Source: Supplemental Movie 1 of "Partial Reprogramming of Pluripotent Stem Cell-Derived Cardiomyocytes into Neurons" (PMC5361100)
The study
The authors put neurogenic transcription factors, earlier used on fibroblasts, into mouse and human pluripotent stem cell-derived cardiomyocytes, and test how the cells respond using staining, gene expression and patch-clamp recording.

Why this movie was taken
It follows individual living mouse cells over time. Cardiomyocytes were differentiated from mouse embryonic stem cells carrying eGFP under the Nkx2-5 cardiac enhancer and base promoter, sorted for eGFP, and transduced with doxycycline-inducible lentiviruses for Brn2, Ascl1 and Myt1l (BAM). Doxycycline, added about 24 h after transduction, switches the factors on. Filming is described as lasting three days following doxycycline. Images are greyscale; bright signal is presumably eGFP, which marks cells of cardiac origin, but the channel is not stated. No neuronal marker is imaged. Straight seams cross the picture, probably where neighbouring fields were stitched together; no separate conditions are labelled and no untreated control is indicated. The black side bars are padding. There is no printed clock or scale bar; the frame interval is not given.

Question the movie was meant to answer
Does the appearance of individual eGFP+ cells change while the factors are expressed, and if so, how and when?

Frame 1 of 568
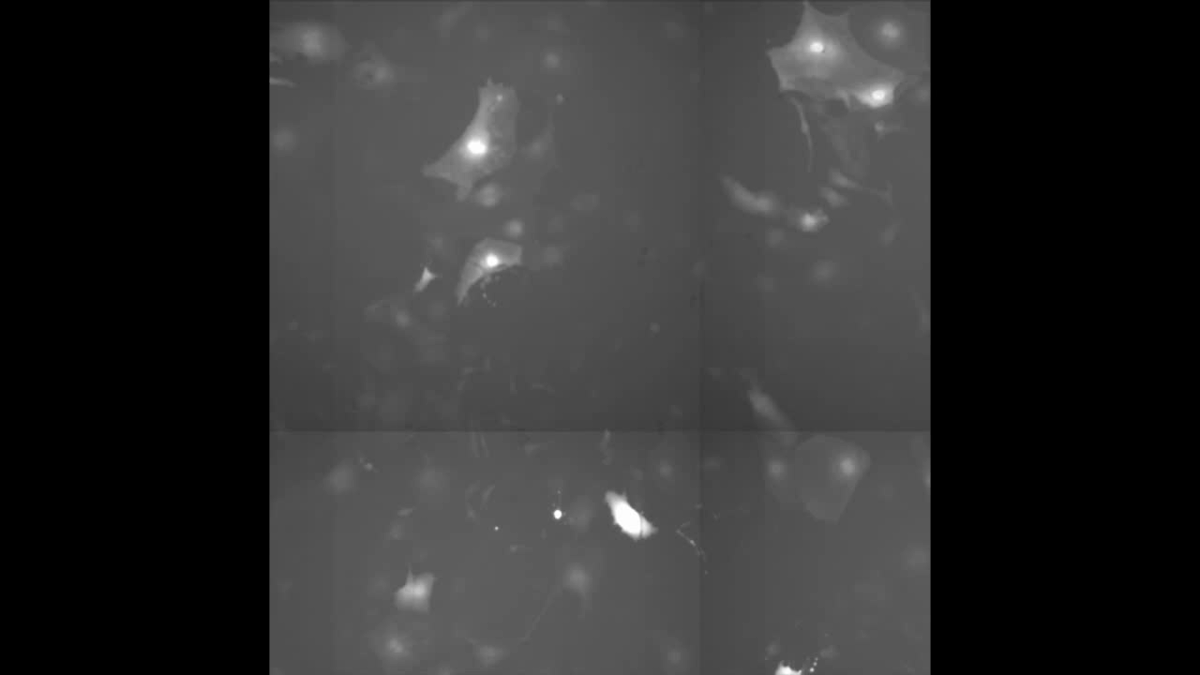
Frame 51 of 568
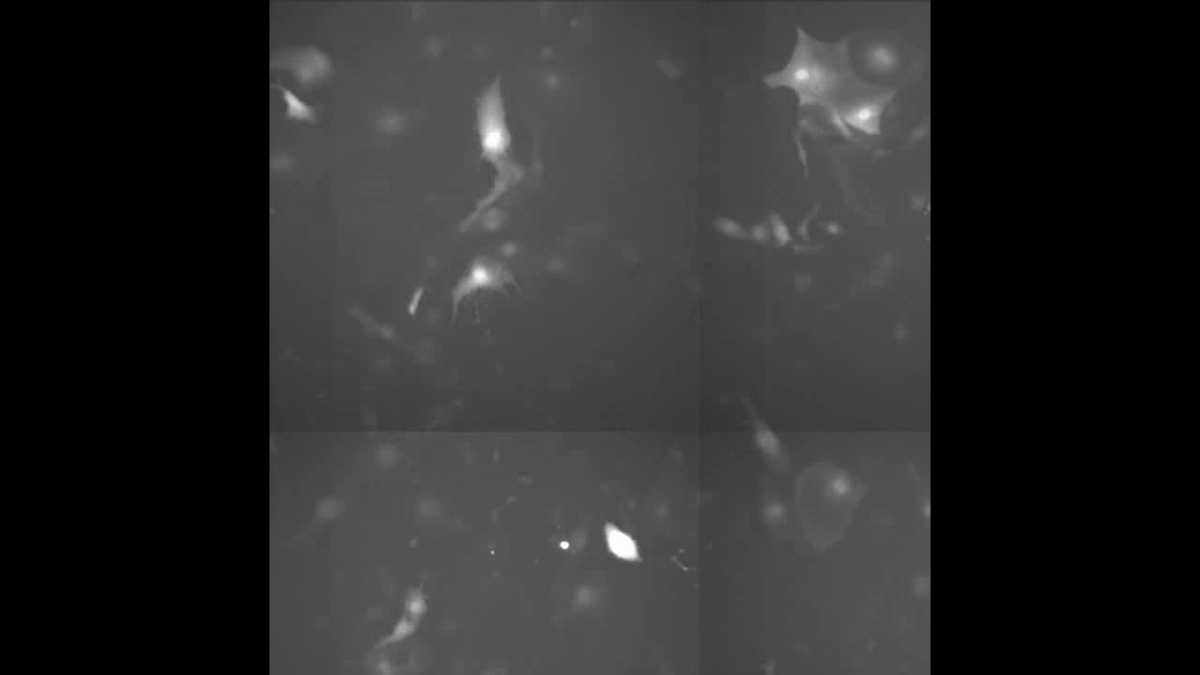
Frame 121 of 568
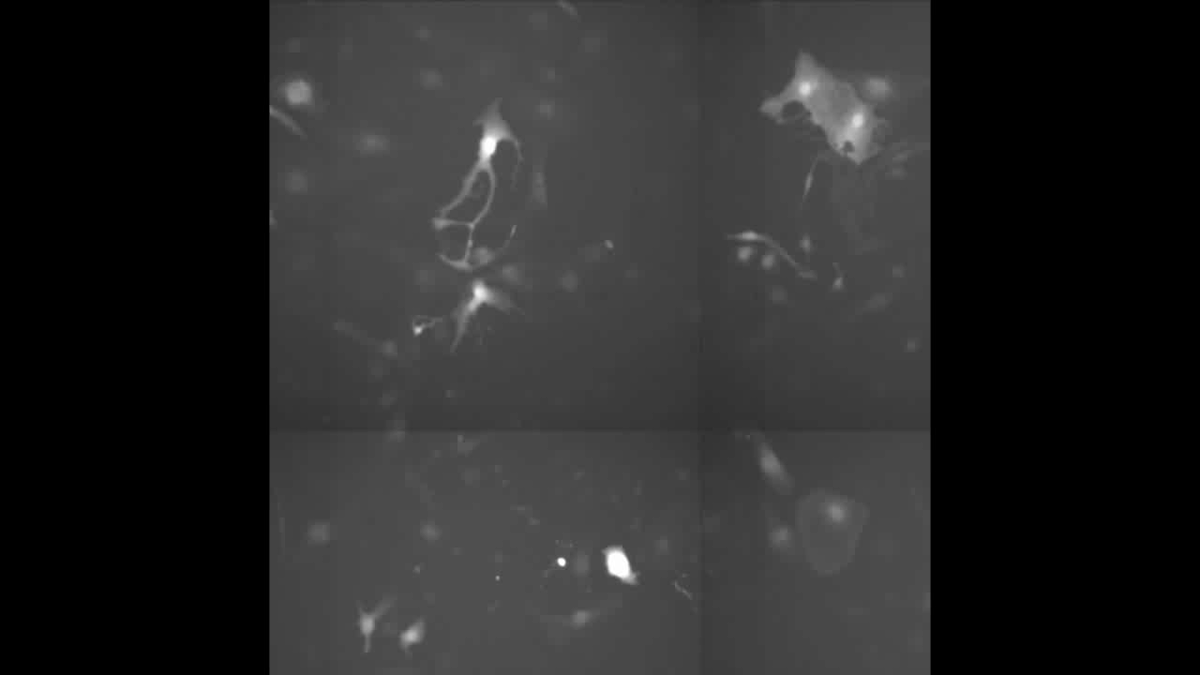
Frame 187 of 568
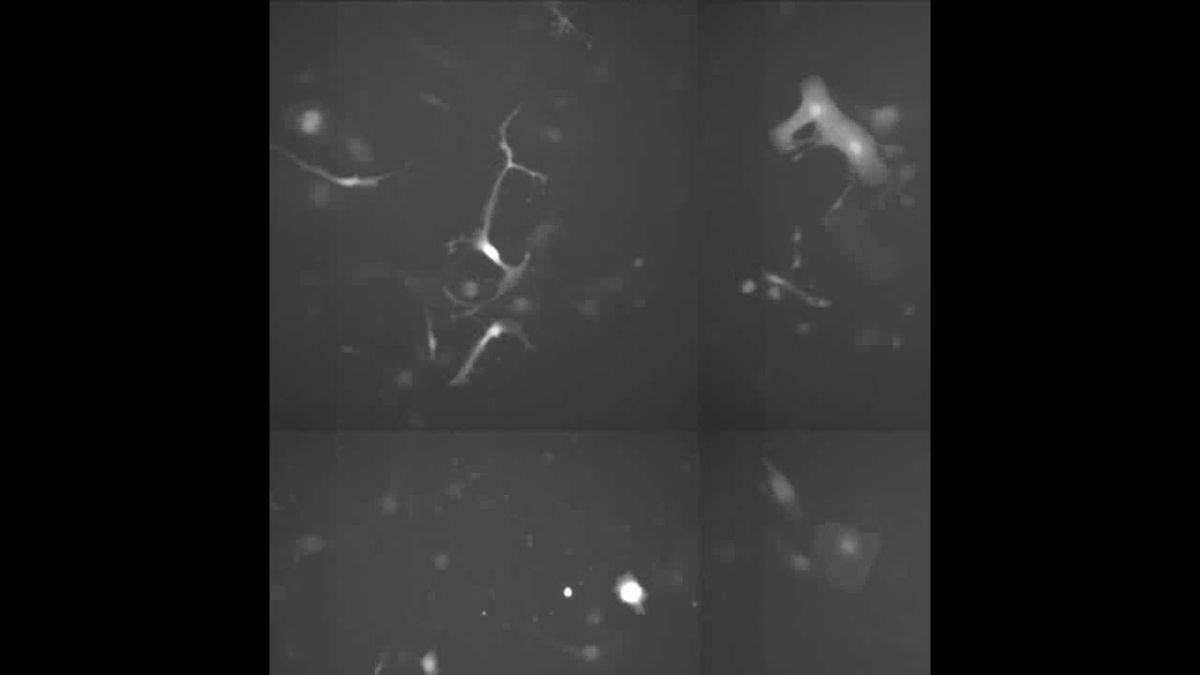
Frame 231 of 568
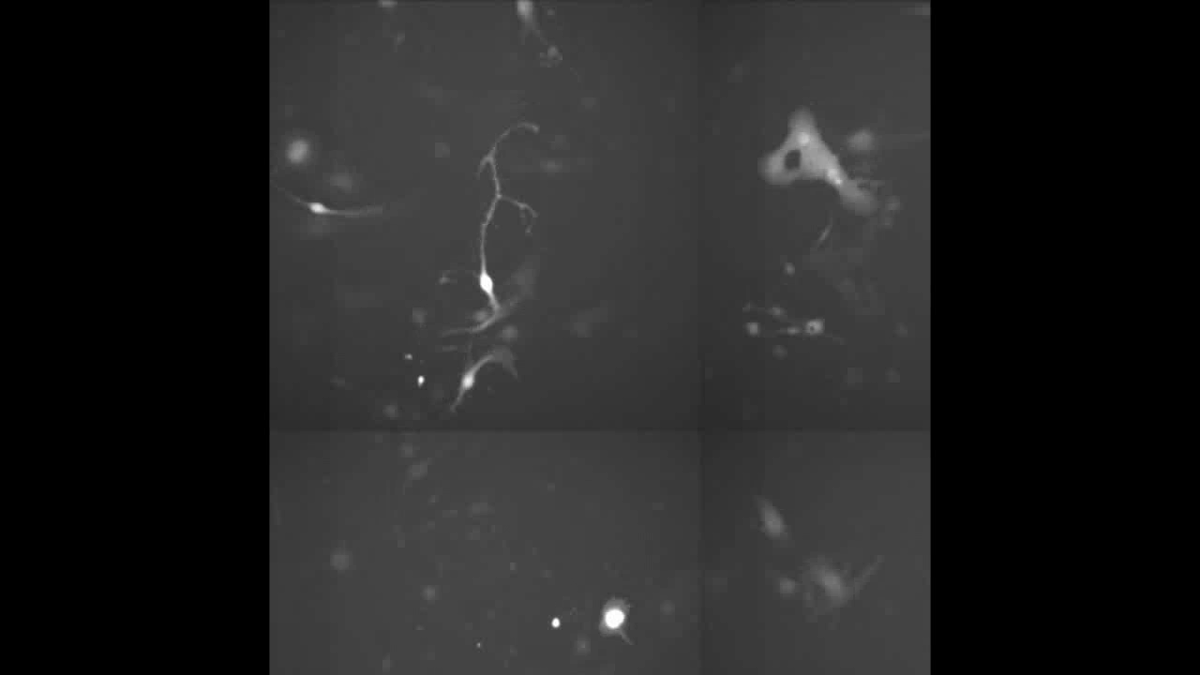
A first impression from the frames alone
The first arbor seems to be carved from a collapsing sheet. Seen: the lower sheet narrows into a bent tail (49-65), then a looped network with cross-links appears between anchored tips (81-129). Known: neurites usually emerge from a compact soma by growth-cone advance. Inference: sheet thinning or perforation between adhesions may give a cardiomyocyte a ready-made arbor, later extended by true outgrowth of the upper process (194-258). This would be a two-stage route to neuron-like shape.

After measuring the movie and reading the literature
Only part of the arbor is sheet remnant
In the one heart-derived cell tested, three of seven early branch segments trace back to its shrinking flat sheet, two crossed former sheet ground that had gone largely dark before they appeared, and two appeared outside it.

The tests that would settle this, faster imaging with membrane, adhesion and microtubule markers and an untreated control, cannot be run on this movie. What follows concerns one cell and seven hand-chosen branch paths.

The description is right: a broad cell loses its lower sheet, becomes a body with a bent tail, and then shows a looped arbor. The claim that the first arbor was carved from the sheet holds for only three of the seven paths.

The movie is coarse: 568 frames hold 39 distinct pictures, so the event spans ten time points. I removed the stage drift and followed each path backwards.

Three paths descend from the sheet. The stem is the narrowed tail, although it slid 9-12 pixels before settling; the lower stub is always present; and the left horizontal branch persists as a thin line and later thickens. That last continuity depends on a line-sensitive measure, because by plain brightness the branch almost vanishes for two time points.

Two paths, the left limb and the upper-right branch, cross former sheet ground that goes largely dark before they appear. For the left limb this holds at thresholds from 5 to 16. A more forgiving test does find a weak signal there, but it finds similar signal on a path outside the sheet, so a dim fibre is neither shown nor excluded. The last two paths, the lower arcs, lie outside the early sheet.

Other measurements do not favour carving. No hole precedes the loop, and the 77% overlap between arbor and old sheet is within what rotating the same arbor gives, up to 81%. The one neighbour measured is only just above its own null at first, and not later.

After the loop closes, the soma moves about 90 pixels down the arbor and later shuttles. Much of the upper process is probably left behind by that movement, which is inference.

The paper pictures this cell as Fig. 2A Cell 3, collapse stage included, without discussing branch origin. Figures 1 and 3 add no live view of it. The nearest paper I opened describes collapse, rounding and then new neurites in mesenchymal cells. What is left as new is that this cell skips rounding and keeps remnants as branches. Cause, adhesion anchoring and neuronal nature of these branches are untested. I rate it a modest new case of a known kind.

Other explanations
(1) Left limb (and perhaps upper-right) persisted as a fibre too dim to see, raising the carved share to as much as 5 of 7 (about 25%). For: weak ridge excess with slack at b4-b6; the limb lies 5-12 px inside the b0-b1 sheet. Against: similar excess at the lower-right arc site, outside the sheet; nearly unoccupied at thresholds 7-16.
(2) Whole first arbor carved by thinning or perforation (about 5%). For: 3 of 7 paths, 77% overlap. Against: overlap within null; no hole before the loop; 2 of 7 paths outside the sheet.
(3) Ordinary outgrowth from a compact soma (about 5%). For: late limb and arcs. Against: stem and stub are continuous with the sheet.
(4) Drift, focus, compression or another cell's process (about 5%). Drift corrected; branches brighten while background falls. The lower-right arc passes blob A, so its start is uncertain.
The trigger is a separate question: stress or toxic shrinkage is not excluded. The cell survives and keeps a stable process, which argues against plain death, but nothing here tests neuronal identity of this cell.

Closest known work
Nearest, opened: PMC8187441, mesenchymal stem cells in neural induction; sets out cytoplasmic retraction versus active extension and reports shape collapse, rounding, then new neurites. Same question and same order (collapse, then growth). Left as new: in one factor-transduced cardiomyocyte the cell does not round up first but keeps a tail, stub and thin fibre that become branches.
Also opened: PMC10913830, review, lamellipodium subdividing into nascent growth cones and membrane subsiding around bundled microtubules, in neurons. PMC5561127, retrograde axon extension by soma movement in zebrafish; like the upper process here. PMC10848534, nuclei moving and making protrusions in induced marrow cells. PMC4991392, general review.
Abstract only: PMC2667250, neuronal look without basic neuronal function.

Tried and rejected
Overlap as proof of carving: within its null (77% against max 81%). Perforation: no hole before the loop. 'Left limb ground was empty': narrowed to 'largely dark', because the slack-tolerant ridge test gave weak signal. Neighbour as a clear repeat: rejected, only just above null at b7-b8 and not at b9-b11. All frames as time points: only 39 pictures. Blob A as landmark: it moves on its own. First footprint script returned nothing. Micrometre scale: rejected. Lower-left pair: leaves the field, not used.

